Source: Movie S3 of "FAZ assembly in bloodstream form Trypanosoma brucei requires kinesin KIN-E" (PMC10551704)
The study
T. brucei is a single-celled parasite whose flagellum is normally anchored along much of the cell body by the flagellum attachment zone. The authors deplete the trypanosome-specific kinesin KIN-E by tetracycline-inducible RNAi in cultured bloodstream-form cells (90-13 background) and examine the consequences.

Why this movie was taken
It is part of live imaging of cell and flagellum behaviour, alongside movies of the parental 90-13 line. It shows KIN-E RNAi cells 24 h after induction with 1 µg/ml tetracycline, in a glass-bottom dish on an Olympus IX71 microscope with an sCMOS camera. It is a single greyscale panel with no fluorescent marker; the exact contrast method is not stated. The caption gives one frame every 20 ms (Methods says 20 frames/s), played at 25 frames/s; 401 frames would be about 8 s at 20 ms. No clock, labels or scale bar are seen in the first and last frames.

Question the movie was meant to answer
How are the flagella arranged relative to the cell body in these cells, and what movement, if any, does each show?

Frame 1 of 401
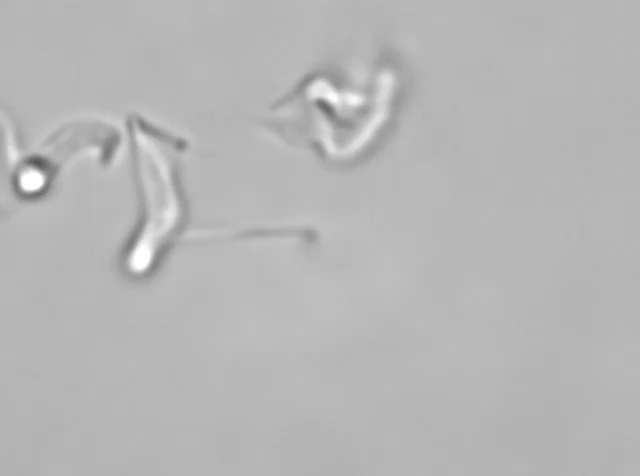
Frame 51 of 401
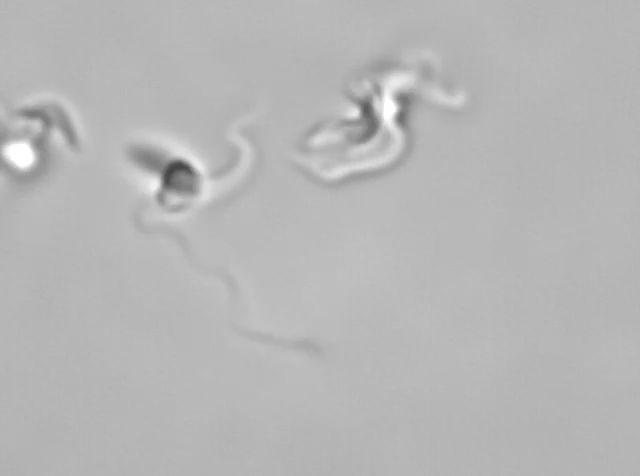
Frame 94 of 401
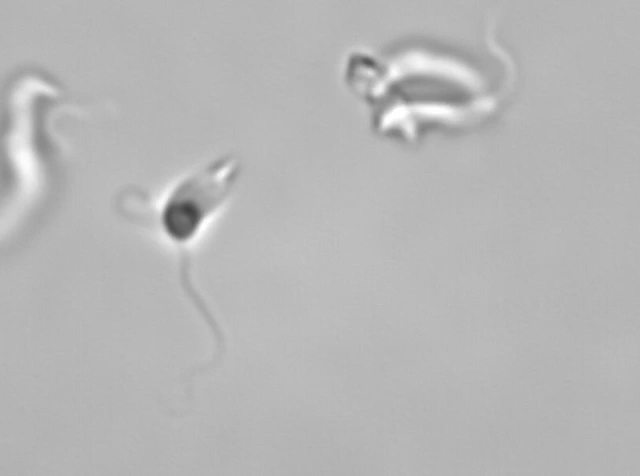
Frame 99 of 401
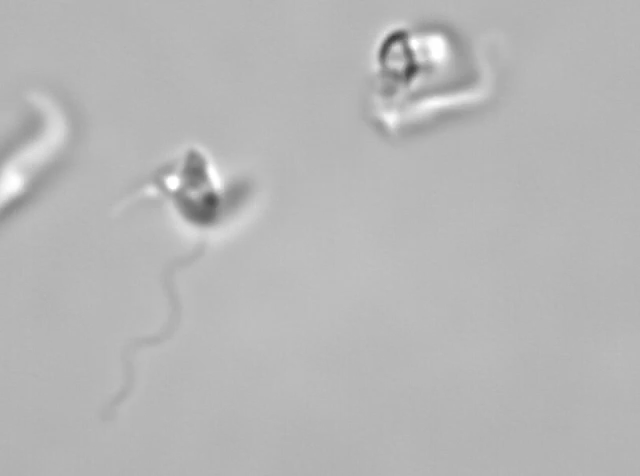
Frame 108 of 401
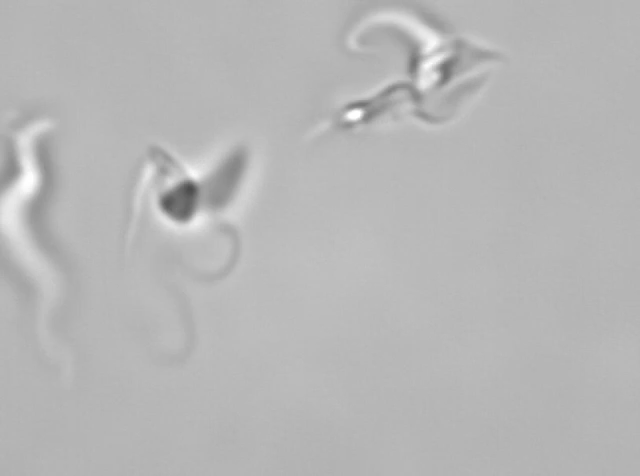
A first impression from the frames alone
Two motile flagella on one cell, one coupled to the anterior body and one free along its visible length. Seen: a long filament from the flank forms several bends at once (51, 99), a zigzag (125) and a serpentine (198), while the presumed posterior end often stays nearly still. The other flagellum continues from the tapered arm and bends with it. Established: the FAZ holds the flagellum to the body, and the FAZ protein FLAM3 is linked to KIN-E in procyclic cells. Inference: lateral attachment failed for one flagellum only, with axonemal motility kept. This selectivity suggests KIN-E is needed to build a new attachment more than to maintain an old one. The movie cannot say which flagellum is new.

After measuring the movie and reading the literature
One beating flagellum has come loose
In one trypanosome depleted of the kinesin KIN-E, one of its two flagella waves freely from the side of the cell while the other moves with the body, which the source paper already shows and explains as failure to attach the new flagellum.

What cannot be tested comes first: this unlabelled movie shows neither which flagellum is new nor the state of the attachment zone. Those steps rest on the paper's fixed cells.

A bloodstream trypanosome normally carries its flagellum fixed along the body. In this movie one cell, the central one, has two flagella in different states. One continues the tapered front and, by eye, bends with it. The other leaves the flank and waves free. In a fixed sample of 24 frames the free filament is clearly separate in 13; in the other 11 the cell is end-on, folded or touching a neighbour. Consecutive frames show several alternating bends that change within a few frames. Traces in 14 frames put its projected visible length at 138-299 pixels, at most about 26 um on an approximate scale. No frames are repeated or spliced.

The arrangement goes with the treatment in the few movies available: free beating flagella in 1 of 1 other RNAi movie, none in 2 of 2 parental movies. A common detector gave medians of 236 and 284 pixels for RNAi against 33.5 and 22.5 for parental movies, but it counts all cells in view. Against the first reading, the posterior end was not shown to be still.

The best explanation is that KIN-E is needed to assemble the attachment of a new flagellum, while the old one keeps its own. In the paper, attachment-zone stain is interrupted where the new flagellum detaches and unaffected along the old; electron microscopy agrees; detached flagella rise from about 20% to 50% between 16 and 24 h. Against an absolute rule, 8.4% of cells at 24 h have one kinetoplast, one nucleus and a detached flagellum, and a reviewer questioned an image, later removed, that seemed to show a detached old flagellum. Secondary effects of failed division are also possible.

The finding is not new. It is a Results heading and Figure 3, and Figure 3D comes from this movie. Loss of FLA3 in bloodstream cells gave the same picture earlier, with beating detached flagella beside an attached old one; FLAM3 loss also detaches flagella, and KIN-E loss in procyclic cells spares the old attachment zone.

Two by-products are minor. Figure 3D seems to skip frame 94 and swap 97 and 98. Bends ran tipward in 7 of 11 frame pairs, with 2 near zero and 2 baseward, which is too mixed and too slowly sampled to claim a direction.

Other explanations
1. The free flagellum is the old one (maintenance failure). About 12% for this cell. For: age unmarked; 1K1N detached cells exist; reviewer remark. Against: old FAZ stain intact and TEM. Not testable here.

2. Secondary defect in a cell that has already failed division. About 15% as a contribution. For: 19.3% >2K2N cells w/ df at 24 h, reviewer's concern about 24 h, a four-flagellum cell in Figure 5A. Against: the central cell looks to have one body and two flagella, and detachment is already present at 16 h. DNA content not visible in the movie.

3. Passive filament, or a neighbour's filament. Under 3%. Against: bends change frame to frame and the filament stays at the same flank in consecutive frames away from neighbours.

4. Ordinary late-division splaying or free anterior tip. Under 5%. Against: 0 of 2 parental movies show it; only one parental dividing cell was available.

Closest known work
Nearest: PMC10551704 (source; opened): same cell, same claim, so nothing is left as new. 

PMC3546053 (opened, passages): FLA3 RNAi in bloodstream cells; new flagella detach, the existing one stays attached, detached flagella beat rapidly. Different protein only. 

PMC4541047 (opened, passages): FLAM3 RNAi in bloodstream cells; about 70% with a detached flagellum at 24 h and a cytokinesis defect. Different gene; no beating claim in the passages read. 

PMC5993322 (opened, passages): KIN-E RNAi in procyclic cells; new FAZ shortened, old FAZ and flagellum unaffected, though about 20% of two-flagella cells also had a long unattached old flagellum, read there as descended from already affected cells. Different life-cycle stage. 

PMC4640498 (opened, passages): IC138 RNAi; detachment with abnormal beating as the primary defect.

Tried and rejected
Automatic tracing often followed the body halo; its lengths were discarded for hand-seeded ones. 

Wave direction: not resolved (7/2/2 of 11 pairs). 

Still posterior end: not supported, crude estimator. 

First gain-2 sheet saturated. 

Scoring of every 16th frame left 11 of 24 frames unclear. Neighbouring cells also seem to have side filaments (e.g. left cell, frame 376) but were not counted.

